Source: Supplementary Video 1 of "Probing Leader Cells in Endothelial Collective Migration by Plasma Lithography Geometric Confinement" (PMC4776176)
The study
The authors grow human umbilical vein endothelial cells (HUVEC) on plasma-treated polystyrene patterns that confine the cell sheet to a chosen shape. Lifting off a PDMS blocker opens a cell-free region without scratching the cells, and the authors film how the sheet moves into it.

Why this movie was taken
It is the velocity mapping of cells in a rectangular (constant-width) pattern, to which converging and diverging patterns are compared. The file caption gives only the video number; the pattern type comes from the text. Cells are untreated and unlabelled. Left: phase contrast, with the cell-free region at the bottom. Middle: speed from particle image velocimetry (12.5 µm window), blue 0 to red 75 µm/h. Right: direction of movement, red 0° (toward the cell-free region) to blue 180° (away from it). Both map panels are entirely black in the first frame. Scale bar 150 µm. No clock is printed and the frame interval is not stated.

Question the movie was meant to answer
How are migration speed and direction distributed across the cell sheet, and how do they vary over time?

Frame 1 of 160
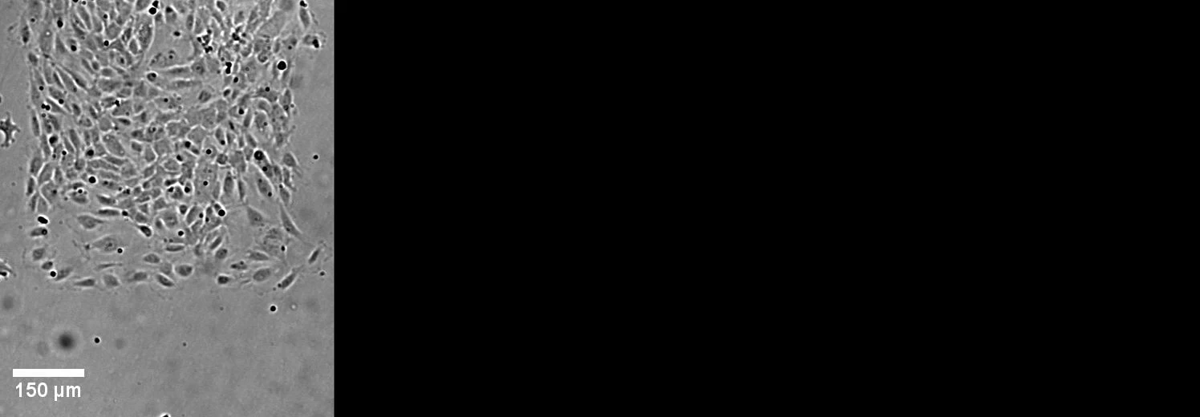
These human umbilical vein endothelial cells form a strip that has just gained open space along one end, and they are poised to migrate into it. Endothelial cells normally line vessels as a monolayer held together by VE-cadherin junctions. In other endothelial and epithelial sheets, a free edge lets border cells extend Rac-driven lamellipodia and pull on the substrate, and junctions pass that pull to followers, while contact with neighbours suppresses protrusion at the rear. Because the blocker was lifted rather than scraped, the response should come mainly from free space, with little wound damage. The experiment asks how fast, and in which direction, each part of the sheet moves when its width stays constant.

For now the sheet still keeps the blocker's outline: its front is nearly straight across a strip roughly 550 µm wide, and the side borders hold, with only a few stray cells outside. Cells are tightly packed at the rear but looser near the front, where gaps separate small, spread or spindle-shaped cells, so junctional coupling there is probably weak. No distinct leader cell stands out. Small rounded bodies on the sheet are probably dead or poorly attached cells. The blank maps cannot be read as stillness, since velocity needs a pair of frames.

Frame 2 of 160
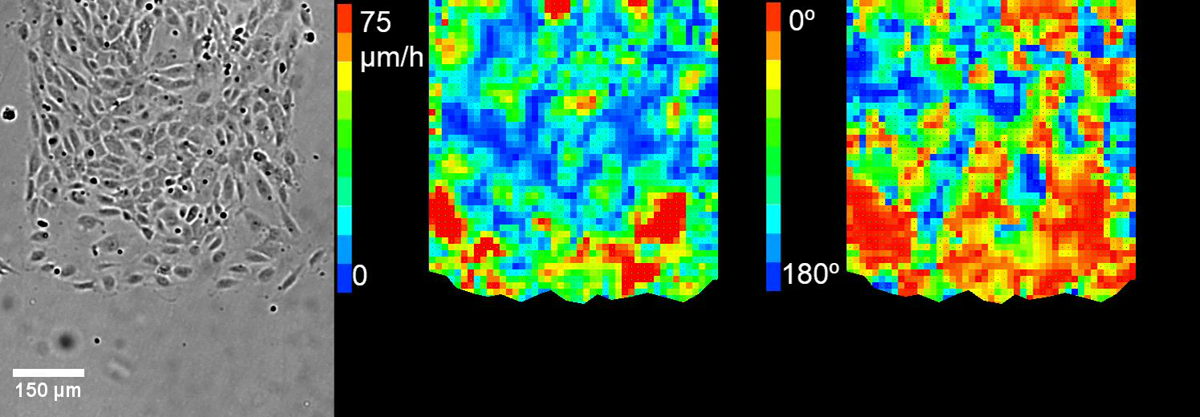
The sheet has begun to polarise from its free end: cells in roughly the front 150 µm are the faster ones, and most of them are heading into the open space. Behind them, cells mostly creep at low speed in mixed directions, the jostling expected of crowded cells that have room to jiggle but none to advance into. The forward bias therefore has not spread through the strip, which fits a cue that starts at the free edge and probably passes backward as junctional pull and loosened packing.

The front is also uneven. Its fastest patches, at the top of the speed scale, lie toward the two flanks, where cells are sparse, mostly 100-150 µm behind the border. Cell outlines in both patches shifted forward by about 7-8 µm, so this is real movement. No single cell leads it, and the border itself has barely advanced, so it looks more like groups closing up behind the edge than leaders pulling it. Outside the strip, a stray spread cell has rounded up, perhaps detaching or entering mitosis.

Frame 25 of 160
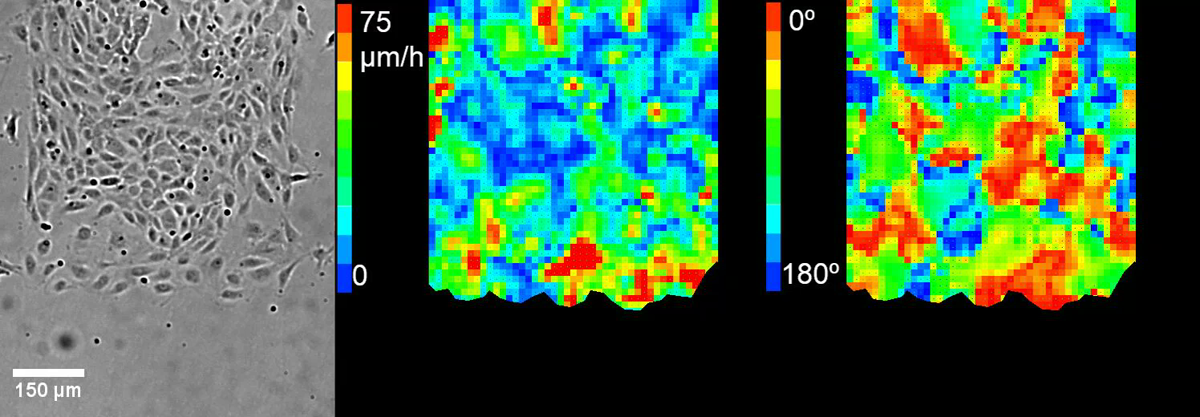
The sheet has lost much of its first forward bias: the share of the front 100 µm heading into the open space fell from about four-fifths to two-fifths, then recovered to only about half. Cells there still move about twice as fast as those 300-400 µm back, yet the front gained only about 10-20 µm in places, so much of their motion probably goes into turning, sideways shifts and respreading. The fast flank patches I considered possible early leaders did not last. Fast spots came and went at different places along the border, and forward movement is now most coherent in the central and right part of the front, while the left part has mixed headings.

Deeper in the strip, groups of cells also head forward, but mostly slowly and beside groups going sideways or backward. This looks more like local, short-lived coordination between neighbours than a wave of pull from the edge. Gaps persist between the sparse front row and the packed cells behind, which probably limits force transmission through VE-cadherin junctions. The stray cell that had rounded up has respread, arguing against detachment.

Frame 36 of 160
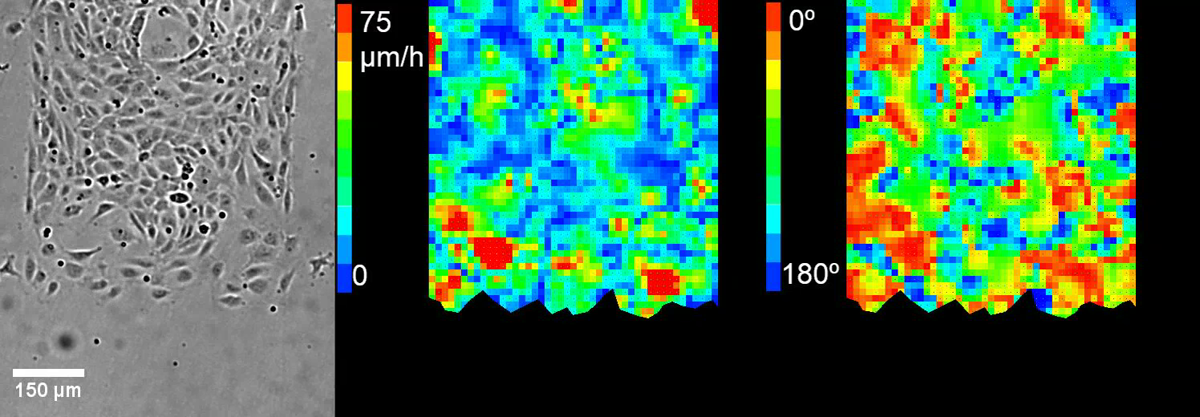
The sheet is still recruiting cells locally, but one region held a common heading for longer than the earlier spots did. On the right side of the front, neighbouring cells headed into the open space together, reaching top speed as a patch well over 100 µm deep before that shared heading fragmented and a small backward-moving area appeared beside it. The lagging right corner has caught up, while the most advanced cells gained only about 15-20 µm, so the front evened out more than it advanced.

Forward movement has now also appeared on the left flank, correcting the mixed headings I saw there. Its fastest spot lies behind the border among loosely spaced cells, so available room, as well as edge position, probably permits speed. The packed interior remains mostly slow and disordered, giving no sign of sustained pull spreading backward. Several rounded, bright cells are now clustered there; phase contrast alone cannot separate division from death. No lasting leader has emerged.

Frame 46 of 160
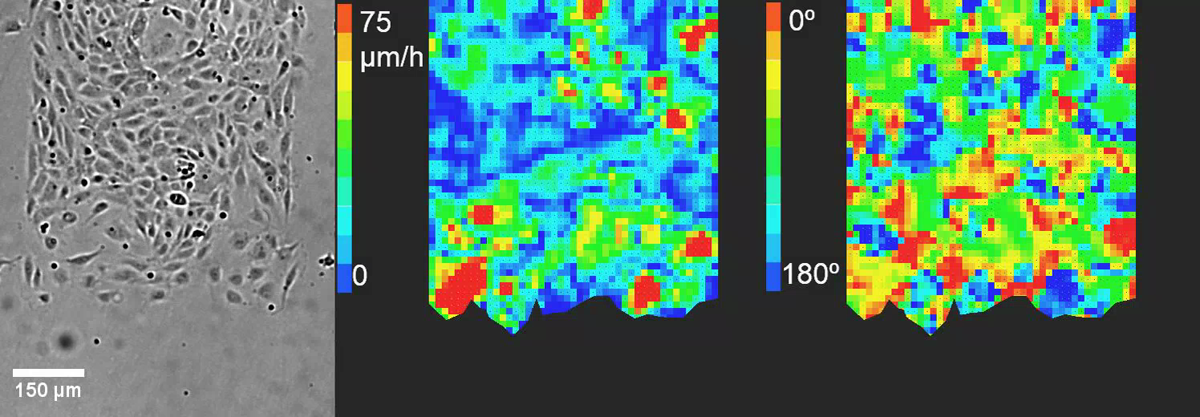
The border cells still mostly work in bursts, and the two flanks now behave oppositely. On the left, fast movement spread through neighbouring cells to form a patch roughly 150 µm deep, mostly heading obliquely forward, then shrank back to the corner. Such a brief surge suggests that loosely packed neighbours set off together for a while, but it did not draw the crowded cells behind into sustained advance. One small cell at that corner did gain about 20 µm and now lies ahead of its neighbours, making it a possible leader.

On the right, the front stays locally fast, but its heading has turned from forward to backward, so speed alone does not identify a leader. Cell outlines there shifted back by about 10 µm, so the reversal is real; retraction or repolarisation after contact with a neighbour could explain it. Elsewhere the front has barely advanced. Deeper in, a patch now drifts obliquely forward, though slowly.

Among the clustered bright bodies, the small ones are probably dying or loosely attached. One large rounded cell instead shows a dark band across its middle, which suggests mitosis.

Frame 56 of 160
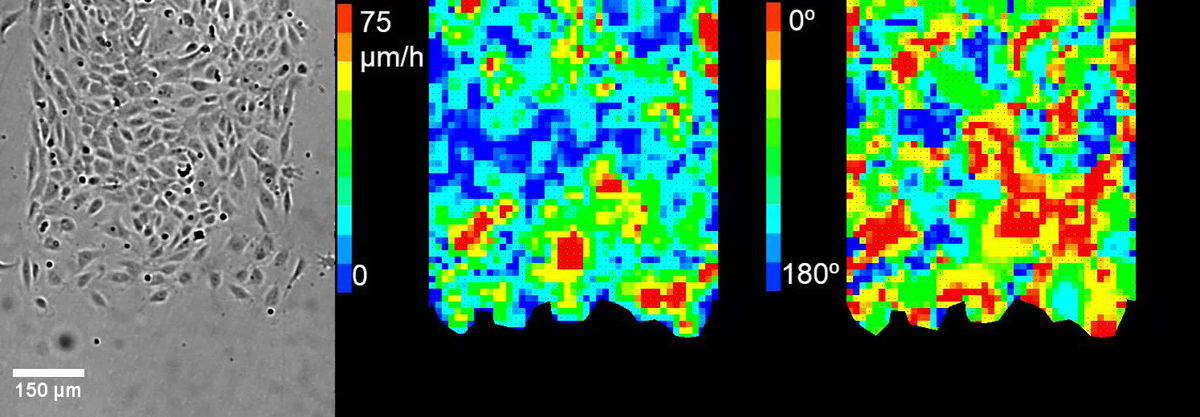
The sheet now shows its strongest shared forward heading so far among cells well behind the border. Right of centre, cells roughly 100-300 µm back align toward the open space, about 70% of that area heading forward and some of it at moderate to high speed, while the packed cells upstream and to the left stay slow and mixed. Loosened packing and local junctional pull could let neighbours align like this, but with no established leader ahead of them, the edge is not clearly towing them.

The border itself still works in bursts. On the left corner, fast cells surged again, largely sideways, then slowed, while the small foremost cell held its place; farther back, another group moved quickly forward. On the right, backward motion has eased toward sideways, and a neighbour is moving toward the corner tip as the slender cell that reached out there begins to draw back. The cell front gained only about 10-20 µm, so alignment has yet to become much advance.

The large rounded cell with a dark band became a pair and then flattened, so it very probably divided.

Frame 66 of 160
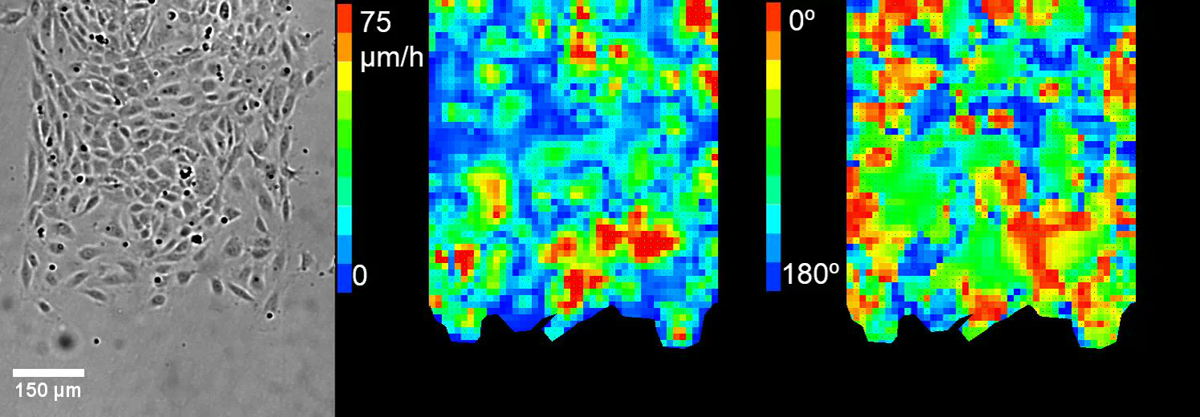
The right corner has changed hands. The slender cell that had reached out there withdrew roughly 30 µm, while its neighbour took the tip with a broad lamellipodium and began carrying a piece of debris forward with it. Cells at that corner turned forward and surged to top speed, and cells behind them shared the heading for a while; the broad alignment behind the border then shrank to a smaller, faster group. As the corner slowed, fast movement appeared roughly 75-165 µm behind the border, forward right of centre but largely sideways nearer the centre. One reading is that departing front cells opened room and followers filled it, with some junctional pull. The order fits, but the interval is too short to separate relay from independent bursts.

On the left, a group roughly 200 µm back also sped up forward, then slowed, leaving mostly sideways motion beside it. The most advanced cell bodies gained only about 10-20 µm, and the packed interior stays mostly slow and mixed, so neighbours still coordinate only locally and briefly.

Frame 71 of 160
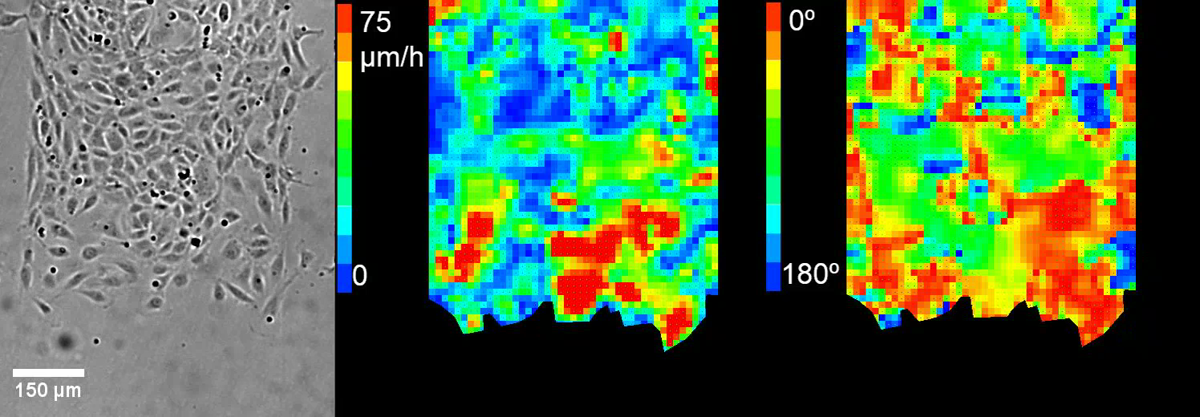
The front part of the sheet has come closer to moving as one: forward headings now dominate much of the front 100 µm or so, replacing the backward and sideways motion left of centre. On the right, the forward group extends roughly 250-300 µm back from the corner, with top-speed patches both at the border and among the cells behind it. Front and followers moving together fits mechanical coupling better than the earlier one-after-the-other pattern did, although a shared response to loosened packing would look similar. The last note's "only locally" now looks too narrow, but whether this alignment lasts is open.

Behind this zone, a band of cells moves at moderate speed but mainly sideways, and the packed rear stays slow and mixed. Forward guidance therefore still fades with distance from free space. The foremost cells have barely advanced, so high speed over this short interval has not yet become clear spreading.

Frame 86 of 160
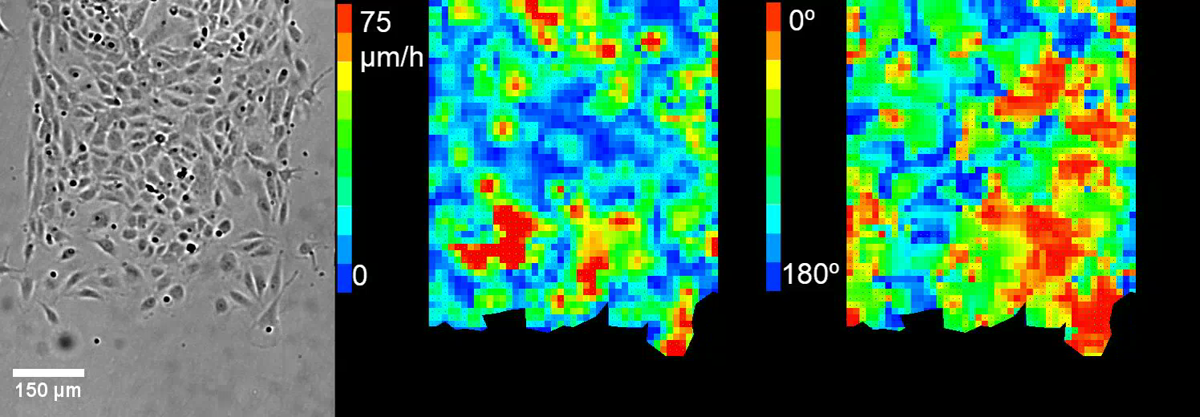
The brief front-wide alignment has broken up, so the coupling I inferred was short-lived. Forward headings at first held across most of the front, but left of centre they gave way from behind: cells roughly 150-250 µm back turned backward, and sideways or backward motion then reached the border. The left fast patch, about 100-150 µm back, now runs largely sideways to backward, and cell outlines there do shift back. Crowded neighbours pulling against each other, or cells circling within loose packing, could cause this.

On the right, forward motion lasted longer. The corner stayed forward in each map, and the fast group behind it kept that heading while shrinking and slowing. The cell that took the corner tip is still there. It has stretched along the advance direction, with a broad lamellipodium ahead and a long trailing process behind, and its body moved forward about 25 µm, carrying the attached debris. It is the best leader candidate so far, although the sheet behind it did not follow as a whole.

Forward headings also appear along the right side deeper in the sheet, mostly slow. Scattered cell-sized fast spots in the interior look like individual movements, not a wave from the edge.

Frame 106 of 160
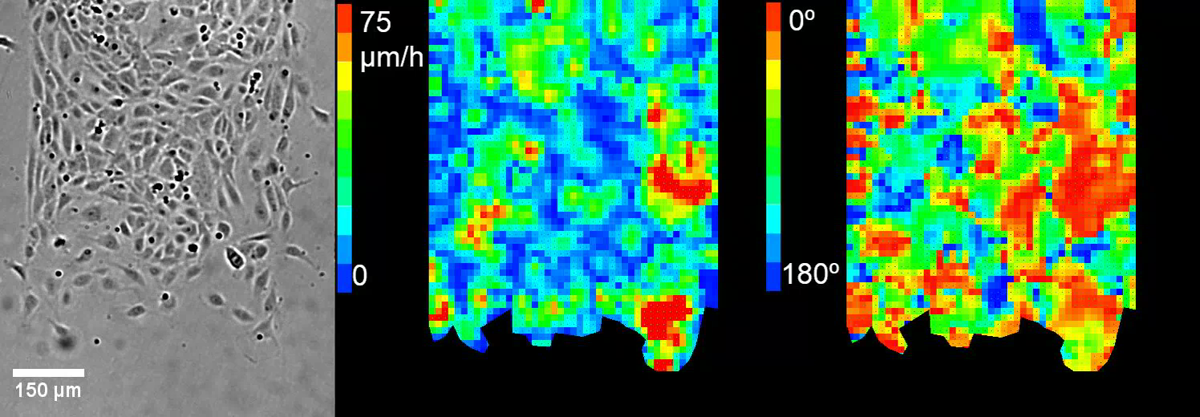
The right corner is now the sheet's most persistent advancing region, and one cell still holds its tip. The leader candidate lost its long trailing process and became shorter and broader, but it kept its wide lamellipodium and the debris it carries. Its body advanced about 15-20 µm and its leading edge about 30 µm, turning from forward to oblique by the end. A second cell directly behind moved forward about 45 µm, closing on the leader. This is the first clear leader and follower pair, although following a path, being pulled and moving independently would look alike here.

Early in this interval forward headings spread through most of the sheet, the widest alignment so far, but within one further map they broke up; a small stage shift may exaggerate the slow part. Along the right side they re-formed deeper, and that rear group now reaches top speed roughly 250-300 µm behind the main border, separated from the corner by slower, mixed cells. Continuous pull from the tip is therefore a weak explanation for the rear group; local coupling or open space along this loosely packed flank is more likely.

On the left, the fast group slowed after part of it turned backward, but the foremost cell there, trackable for many frames, gained about 35 µm. Near the right front, a large cell rounded up with a bright outline and now shows two dark bands, so it is probably in mitosis.

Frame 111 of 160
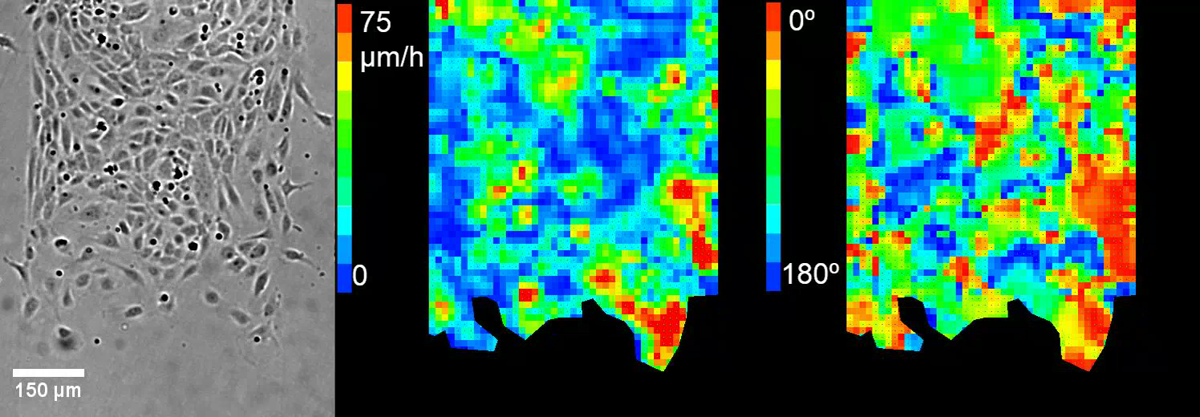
The right flank is still the sheet's most forward-moving part, but its activity has reorganised instead of adding clear advance. Cells at the corner stay near top speed and have turned from oblique back toward straight ahead, yet the tip gained little. Behind them, forward motion narrowed toward the open flank, and fast spots now sit roughly 100 and 220 µm behind the nearby border. A slow patch still separates them from the corner, so room along this loose side, with some local junctional pull, explains the pattern at least as well as towing from the tip.

The rest of the front did not follow. Centrally, forward headings gave way to sideways or backward ones, including a fast spot beside the corner; on the left, the fast group broke into small spots and the corner slowed.

The large rounded cell has been replaced by two smaller, flatter cells with a bright cleft between them, so it very probably completed a division.

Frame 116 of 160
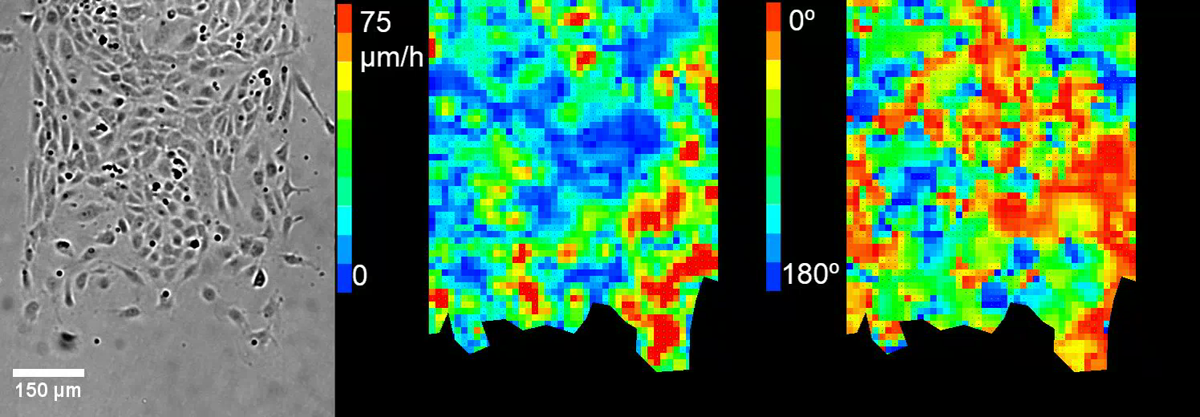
The right flank has become more connected: fast cells now run almost continuously from the corner tip back along the open side for roughly 250 µm, filling much of the slow gap I had used against towing. Most of these cells head forward or obliquely forward, and another fast, mainly forward group lies just behind them across a narrow slower band. Junctional pull along this loose flank is therefore more plausible than before, though a shared response to open space would look similar. The tip itself has barely advanced, so this is not yet a clear leader-driven stream.

The packed interior has also changed. Forward headings now spread over much of it, replacing many sideways ones, but these cells remain mostly slow. Because the region between it and the left and central front is still mixed, a single wave from the edge is unlikely; relaxation of crowding could contribute. On the left, a fast patch near the border enlarged but moves largely sideways to obliquely, so it adds little advance.

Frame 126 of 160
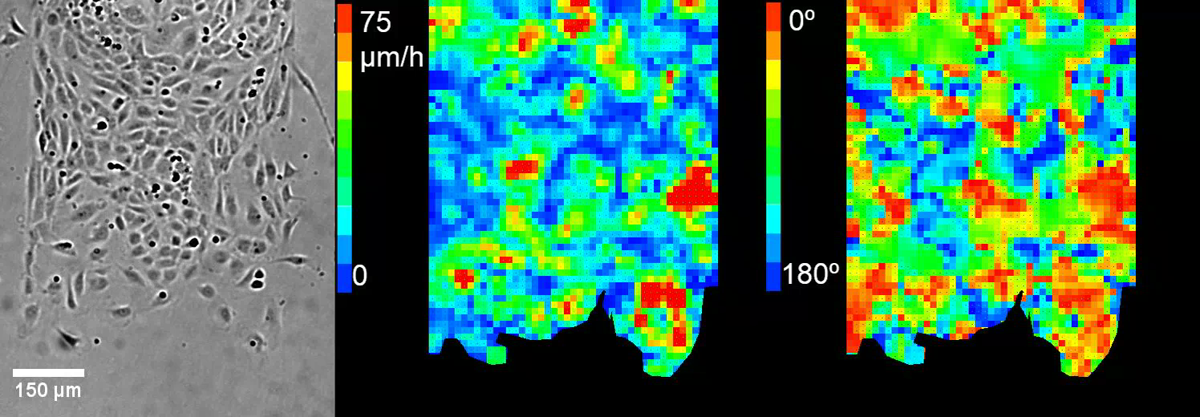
The connected stream along the right flank was short-lived: its cells have separated again into two fast, mainly forward groups. Corner cells slowed first, while cells roughly 200 µm behind the nearby border stayed near top speed; the corner then sped up again, with a slower band of about 100 µm between them. Because the rear group kept going while the tip slowed, the towing I considered more plausible last time loses support. Self-driven motion on loosely packed ground, with local coupling, fits better. The tip gained only about 10 µm.

The interior's broad forward bias also faded, first narrowing to a central rear group with fast spots, then giving way to mixed headings. On the left, fast motion shifted deeper and broke into small spots; cells along that side now head forward, but mostly slowly.

Near the right front, a bright-outlined cell has become two adjacent rounded bodies, probably daughters of a division, which would renew cells locally without driving advance.

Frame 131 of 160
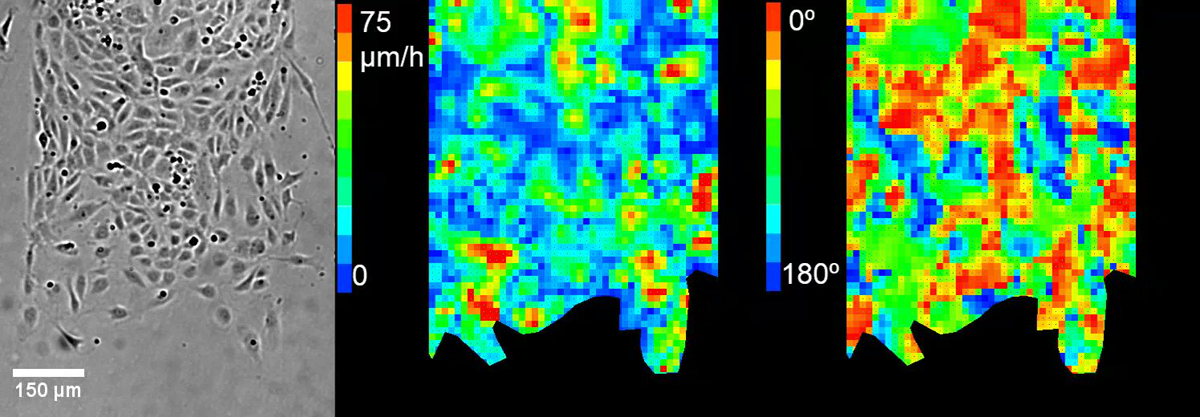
The right corner has lost its drive, showing again that border cells work in bursts even in the most persistent region. Its cells fell from top speed to mostly slow or moderate movement, and their shared forward heading broke into sideways and mixed directions. The long-standing tip cell has drawn out from a compact shape into a spindle pointing into the open space, but the debris on it has not moved forward, so it is stretching more than advancing. About 200 µm behind the nearby border, the other fast group shrank to a narrow strip along the open flank but kept heading forward, which again fits room along that side better than towing.

Activity has shifted left, where fast patches appeared near the border and roughly 200 µm back, moving largely sideways. In the packed interior, forward headings have re-formed, still mostly slow, so this alignment comes and goes independently of the tip.

Near the right front, the paired rounded bodies have flattened into spread cells, strengthening the case for division.

